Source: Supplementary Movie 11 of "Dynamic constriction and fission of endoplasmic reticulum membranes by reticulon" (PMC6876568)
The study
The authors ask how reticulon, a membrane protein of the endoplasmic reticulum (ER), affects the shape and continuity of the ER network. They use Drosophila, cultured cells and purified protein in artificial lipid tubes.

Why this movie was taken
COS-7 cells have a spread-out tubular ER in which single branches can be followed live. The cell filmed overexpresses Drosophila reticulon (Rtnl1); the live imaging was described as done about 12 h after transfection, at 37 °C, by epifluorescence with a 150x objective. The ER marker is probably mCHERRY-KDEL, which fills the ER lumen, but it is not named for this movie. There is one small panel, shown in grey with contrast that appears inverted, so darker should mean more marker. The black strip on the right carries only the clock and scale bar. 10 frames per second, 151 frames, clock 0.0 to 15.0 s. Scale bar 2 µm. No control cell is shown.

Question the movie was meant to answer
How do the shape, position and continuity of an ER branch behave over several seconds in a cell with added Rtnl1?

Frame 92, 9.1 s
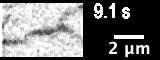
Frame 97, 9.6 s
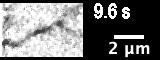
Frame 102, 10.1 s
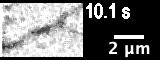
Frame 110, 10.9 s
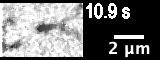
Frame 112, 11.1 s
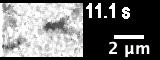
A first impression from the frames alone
Before the break the segment becomes a swelling between two necks, and only one neck fails. Seen: besides the thin lower step, a narrowing or pale neck on the junction side recurs in sampled frames at 9.6, 9.8, 10.1, 10.2 and most clearly 10.7 s, a longer period than the 10.4-10.7 s given in the notes. The segment between the necks shortens and thickens into a spindle by 10.7 s. The lower link is lost at 10.9 s while the junction neck fills. Inference: this resembles a tube beading (pearling) before scission. If both necks had cut, a free ER fragment would have formed. Loss of pull after the first cut may have rescued the second neck.

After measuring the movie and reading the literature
A swelling between two necks before ER breakage
In one filmed break of an ER branch, the last half second shows a short swelling with a thin stretch on each side; the thinner side gives way, and within 0.3 seconds the other side is filled again as the swelling slides into the nearby junction.

The decisive test cannot be run: there is no movie of a cell without added reticulon, and tension was not measured. What follows is one event in one cell.

A branch of the ER was said to form a swelling between two necks before it broke, with only the lower neck failing. As a description this holds. Two dips flank a swelling, and the junction-side dip survives averaging. In f105-109 the lower neck held 0.24 of the marker of the plain left tube [0.17-0.32] and the junction neck 0.58 [0.37-0.83]. The swelling shortened from about 1.8 to 1.0 µm between f83 and f110. The shallower of its two dips was 0.32 of the swelling, the lowest of 22 five-frame blocks before the break, though that block was suggested by the images.

Some measurements go against the stronger reading. Paired dips of about half the swelling were present from about f41, far earlier than 9.6 s, and until about f97 the junction-side stretch carried as much marker as an ordinary tube. The lower neck thinned for seconds before the other. The two necks did not vary together from frame to frame (r = 0.15, detrended -0.22). The swelling's content fell. In Movie 9, pairs as deep or deeper occurred in 5 of 18 blocks, most of them seconds before its break, so such a pair does not by itself announce a cut.

After the cut, marker left the middle and entered the junction within 0.3 s, and the kymograph shows the swelling sliding right. Recoil of the stump is enough to refill the surviving neck; rescue by lost tension is untested. Movie 10, 1 of 2 other cell movies, also has a swelling beside the failing link and a shallower dip that fills as the stump shortens.

The source paper defines fission by one local constriction, but its Fig. 4 shows reticulon nanotubes as bulges joined by thin necks. Asked where tubes break, the authors answered near reservoirs; if the junction is the cell's reservoir, this branch broke on the other side, once. Super-resolution work already reports luminal blobs and minima along ER tubules, with RTN4a making them more stable, and warns that minima need not be narrowings.

Verdict: real, modest and largely expected. What is left as new is a single live event in which the deeper of two unequal necks parted and the shallower one refilled.

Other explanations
1. True pearling instability just before scission, with both necks narrowing together. For: both means fall over f97-109, lowest in the last block. Against: one swelling, no wavelength; the lower neck thins seconds earlier; frame-to-frame correlation of the necks 0.15, detrended -0.22 (noisy, weak evidence); content of the swelling does not rise; equally deep pairs in Movie 9 long before its break. About 15%.
2. The second neck was about to cut and was rescued by loss of pull. For: it refilled right after the first cut. Against: it kept about a third of the swelling's marker, and the incoming swelling explains refilling. About 8%, overlapping with 1.
3. Noise or compression. Against: survives averaging; bootstrap 0.27-0.44 of the swelling. Below 3%.
4. Tilt out of focus. For: epifluorescence, one channel, and apparent width at the lower neck rises from 380 to 474 nm. Against: the junction neck gets narrower, not broader (380 to 334 nm), and the lower link then really parts. About 8%.
5. Junction geometry: a normal tube between a swelling and a bright junction looks like a neck. Fits before f97; does not fit f105-109.

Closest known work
Nearest: PMC6876568 (opened; source): beaded, constricted reticulon nanotubes, and ER breakage after local constriction. Left as new: only that in 1 live event the deeper of two necks around a swelling parted and the shallower one refilled.
PMC6742417 (opened, passages): periodic luminal blobs and minima along peripheral ER tubules by STED; RTN4a overexpression makes accumulation sites more stable; cites GI-SIM work on bulges and constrictions. Same: swellings between dips. Differs: no scission, finer scale; warns that minima need not be membrane constrictions.
PMC11643642 (opened, passages): model of pinching and unpinching ER tubules, citing transient narrowing points. Differs: no breakage.
PMC5021524 (opened, passages): too much Rtn4a fragments the ER; single necks not in the passages read.
PMC5576516 (not opened, abstract only): friction-driven scission of elongating BAR-coated tubes.
PMC8355327 (opened; no relevant passage found).

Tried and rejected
Noise or compression. Dark saturation, repeated frames. Sealed necks squeezing marker into the swelling: content falls, not found. Coordinated frame-to-frame change of the two necks: not found, r = 0.15, detrended -0.22. Specificity of deep paired dips to the moment of breaking: holds within Movie 11 (lowest of 22 blocks) but not in Movie 9 (5 of 18 blocks below 0.32, most of them long before the break). Marker loss at the cut: field total falls from about 30k to 25-27k, but scatter is 3.8k per frame and the decline begins earlier, so no leak is claimed. Edge tracking for recoil speed unstable, no speed claimed. Movies 12 and 13 viewed: not comparable.

